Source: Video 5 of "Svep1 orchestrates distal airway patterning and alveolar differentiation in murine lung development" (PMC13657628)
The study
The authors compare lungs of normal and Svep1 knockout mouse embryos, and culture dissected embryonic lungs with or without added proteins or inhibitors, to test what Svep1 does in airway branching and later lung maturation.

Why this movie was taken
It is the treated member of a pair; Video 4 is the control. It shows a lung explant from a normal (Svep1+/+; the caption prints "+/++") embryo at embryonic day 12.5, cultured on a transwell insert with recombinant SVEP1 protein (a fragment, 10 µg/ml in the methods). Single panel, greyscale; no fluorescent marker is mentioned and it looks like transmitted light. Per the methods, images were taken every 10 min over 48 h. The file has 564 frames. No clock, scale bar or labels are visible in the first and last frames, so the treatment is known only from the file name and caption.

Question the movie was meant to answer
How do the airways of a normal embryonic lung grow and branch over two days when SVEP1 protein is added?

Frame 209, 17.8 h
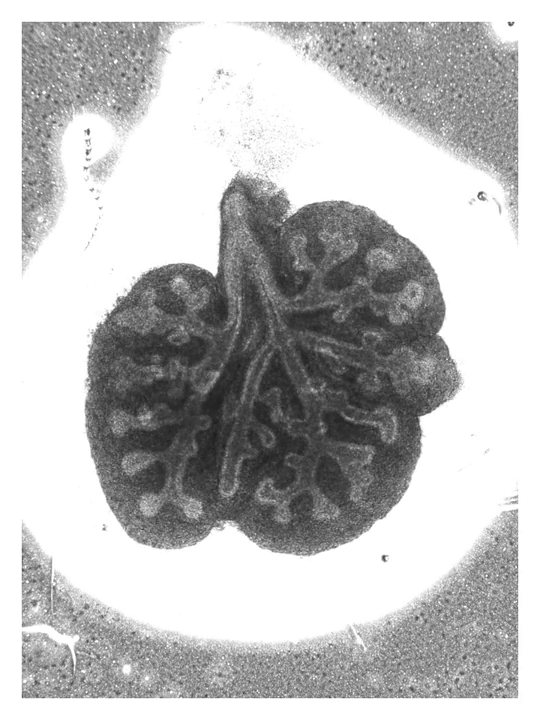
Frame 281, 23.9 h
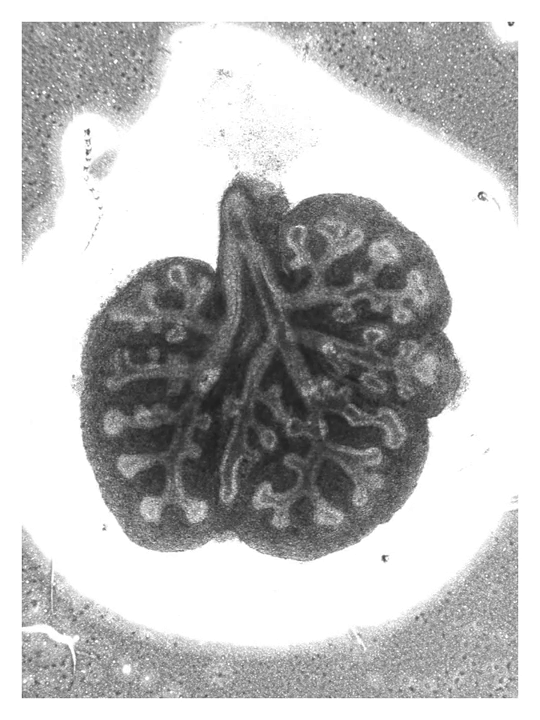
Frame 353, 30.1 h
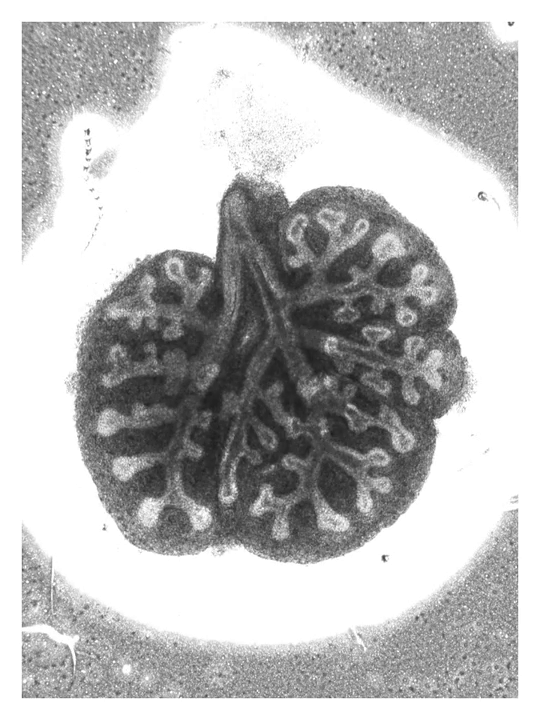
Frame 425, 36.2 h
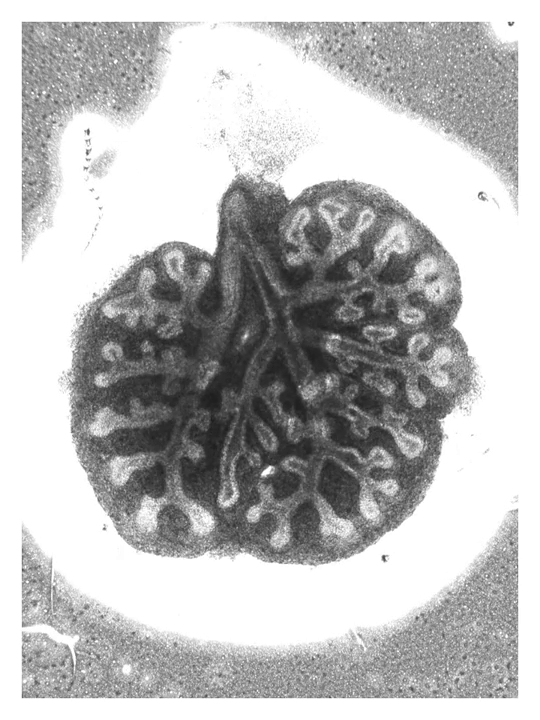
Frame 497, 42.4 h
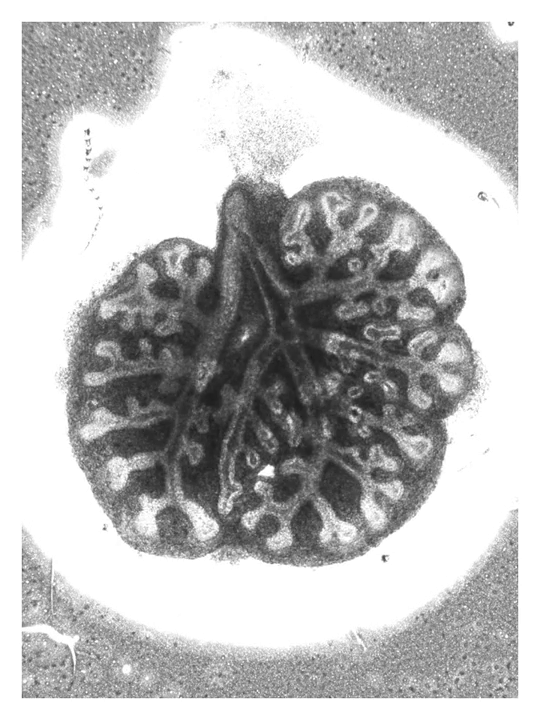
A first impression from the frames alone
Tips begin to split, then appear to relapse into single swollen ends. The caudal tip flattens into a mushroom with two corners by about 17.8 h. It then hooks toward one side and from about 34 h is one large rounded or triangular sac with a side bump. The cranial tip indents from about 33 h into a two-armed chevron, but by 42-48 h it is a swollen end with only a faint cleft. A neighbouring caudal tip with a similar notch completes its split by about 38 h. Tip splitting is usually described as running forward once a cleft is stabilised by matrix or smooth muscle. These tips suggest that an early cleft can be lost, perhaps when luminal swelling outpaces stabilisation or when one side wins the growth signal. A matrix protein added to the medium could plausibly affect cleft stability, but nothing here shows that it does.

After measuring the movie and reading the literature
Lopsided airway splits misread as failed splits
Two airway tips that seemed to start splitting and then give up keep their smaller bud to the end of the film, so these look like ordinary uneven splits, and untreated lungs show the same shape changes.

What could not be tested comes first: the film has no depth, no airway marker and one lung per condition, and I did not score every tip. Cause and frequency therefore remain open. The claim I keep is narrow: in 2 of 2 tips named by the first reader, the smaller bud is still present at the end, so neither tip reverted to one end.

The caudal tip is the clear case. It widens to a mushroom by about 16-24 h. One corner grows outward and swells, and from a distance it becomes 'the tip'. The other remains as a side bump, becomes two-lobed at about 33-35 h and is two small tips by 37-38 h. Its distance from the sac grows from 28 to 45 pixels and the separating valley deepens. 

The cranial tip is less tidy. Its notch faces the stalk, where the inner arm becomes a small two-lobed bud. Brightness contours show no cleft on the outward face until about frame 477-505, when a new flank notch starts and deepens. Against my reading, the valley between the dome and its right corner fills from 0.88 to 0.99 before deepening to 0.80, and a caudal rim track fills as well. I therefore ran the same measure on two splits that complete. The control hammer tip rises from 0.89 to 0.96 before dropping to 0.70; the neighbouring caudal tip rises from 0.83 to 0.89 before dropping to about 0.7. A passing rise is therefore not a sign of failure.

Uneven forward splits occur in 2 of 3 other movies opened: Video 4 and Video 1. Video 2 was viewed too coarsely to judge. Nothing links the shapes to added SVEP1.

The source paper reports fewer peripheral tips with SVEP1 and, in the passages read, no cleft reversal. Its figures could not be displayed, so only legends were checked; the MDAR checklist adds nothing. Blanc et al. 2012 already describe unequal bud growth, swollen tips with several outcomes, and side-branch look-alikes made by end bifurcation.

Seen: persistence of the small buds, their separation, similar splits without added SVEP1. Inferred: that the small buds lie deeper. Untested: mechanism and rate. Conclusion: ordinary uneven branching misread from sparse stills.

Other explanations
1) True loss of a cleft and daughter. For: single outer contour late; valley between cranial dome and right corner fills 0.88 to 0.99. Against: small buds persist in 2 of 2; no outward cranial cleft before about 477; filling also occurs in completing splits. About 3% caudal, 7% cranial.
2) Turning out of the focal plane or overlap. For: small caudal tips are dimmer and late on look like round cross-sections. Against: they do not vanish. Plausible contributor, about 30%, untested without z.
3) Swelling briefly smooths a shallow dent, with no bud lost. For: the same filling values. Against: the measure follows rim peaks. About 15% for the cranial tip; would be ordinary since the control does it too.
4) SVEP1 changes cleft stability. Against: same pattern without added SVEP1; n = 1 pair. About 2%; cannot be tested here.
5) Artefact of repeated frames or display. Against: repeats are pairs; shapes change smoothly over hours. Under 2%.

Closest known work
Nearest opened paper: PMC3402475 (keyword passages opened), Blanc et al. 2012, mouse right cranial lobe. It states that an apparent side branch can be generated through end bifurcation, that buds grow at different rates, and that a swollen 'large belly' can give a trifurcation where an optional side branch may arise. Same: uneven products, swollen intermediates, side-branch look-alikes. Differs: fixed 3D reconstructions E11.25-13.5, not live explants with SVEP1. Left as new: nothing beyond a live example.
PMC3787747 (keyword passages opened), review: domain, planar, orthogonal branching and trifurcation; no tip reversal in the passages read.
Not opened, search openings only: PMC10300433 (mammary tip bifurcation, live), PMC3836695 (salivary cleft model). Searches for reversible or regressing lung clefts gave no direct match; these match titles and abstracts only.

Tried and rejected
Forward peak tracking of the caudal corners slid along the rim, and backward tracks merged onto the sac before about frame 270; those values are not used as support. Small-bud contrast (20-33) is often below the 95th percentile of blob contrast in that region (35-39), so bud identity rests on continuity in the pictures, not brightness alone. Solidity of the cranial mask was rejected as a cleft measure because the stalk enters the mask. The straight-line valley is weak as a stand-alone test since it rises temporarily in completing splits too. The first script ran out of memory. A full tip count was not done.

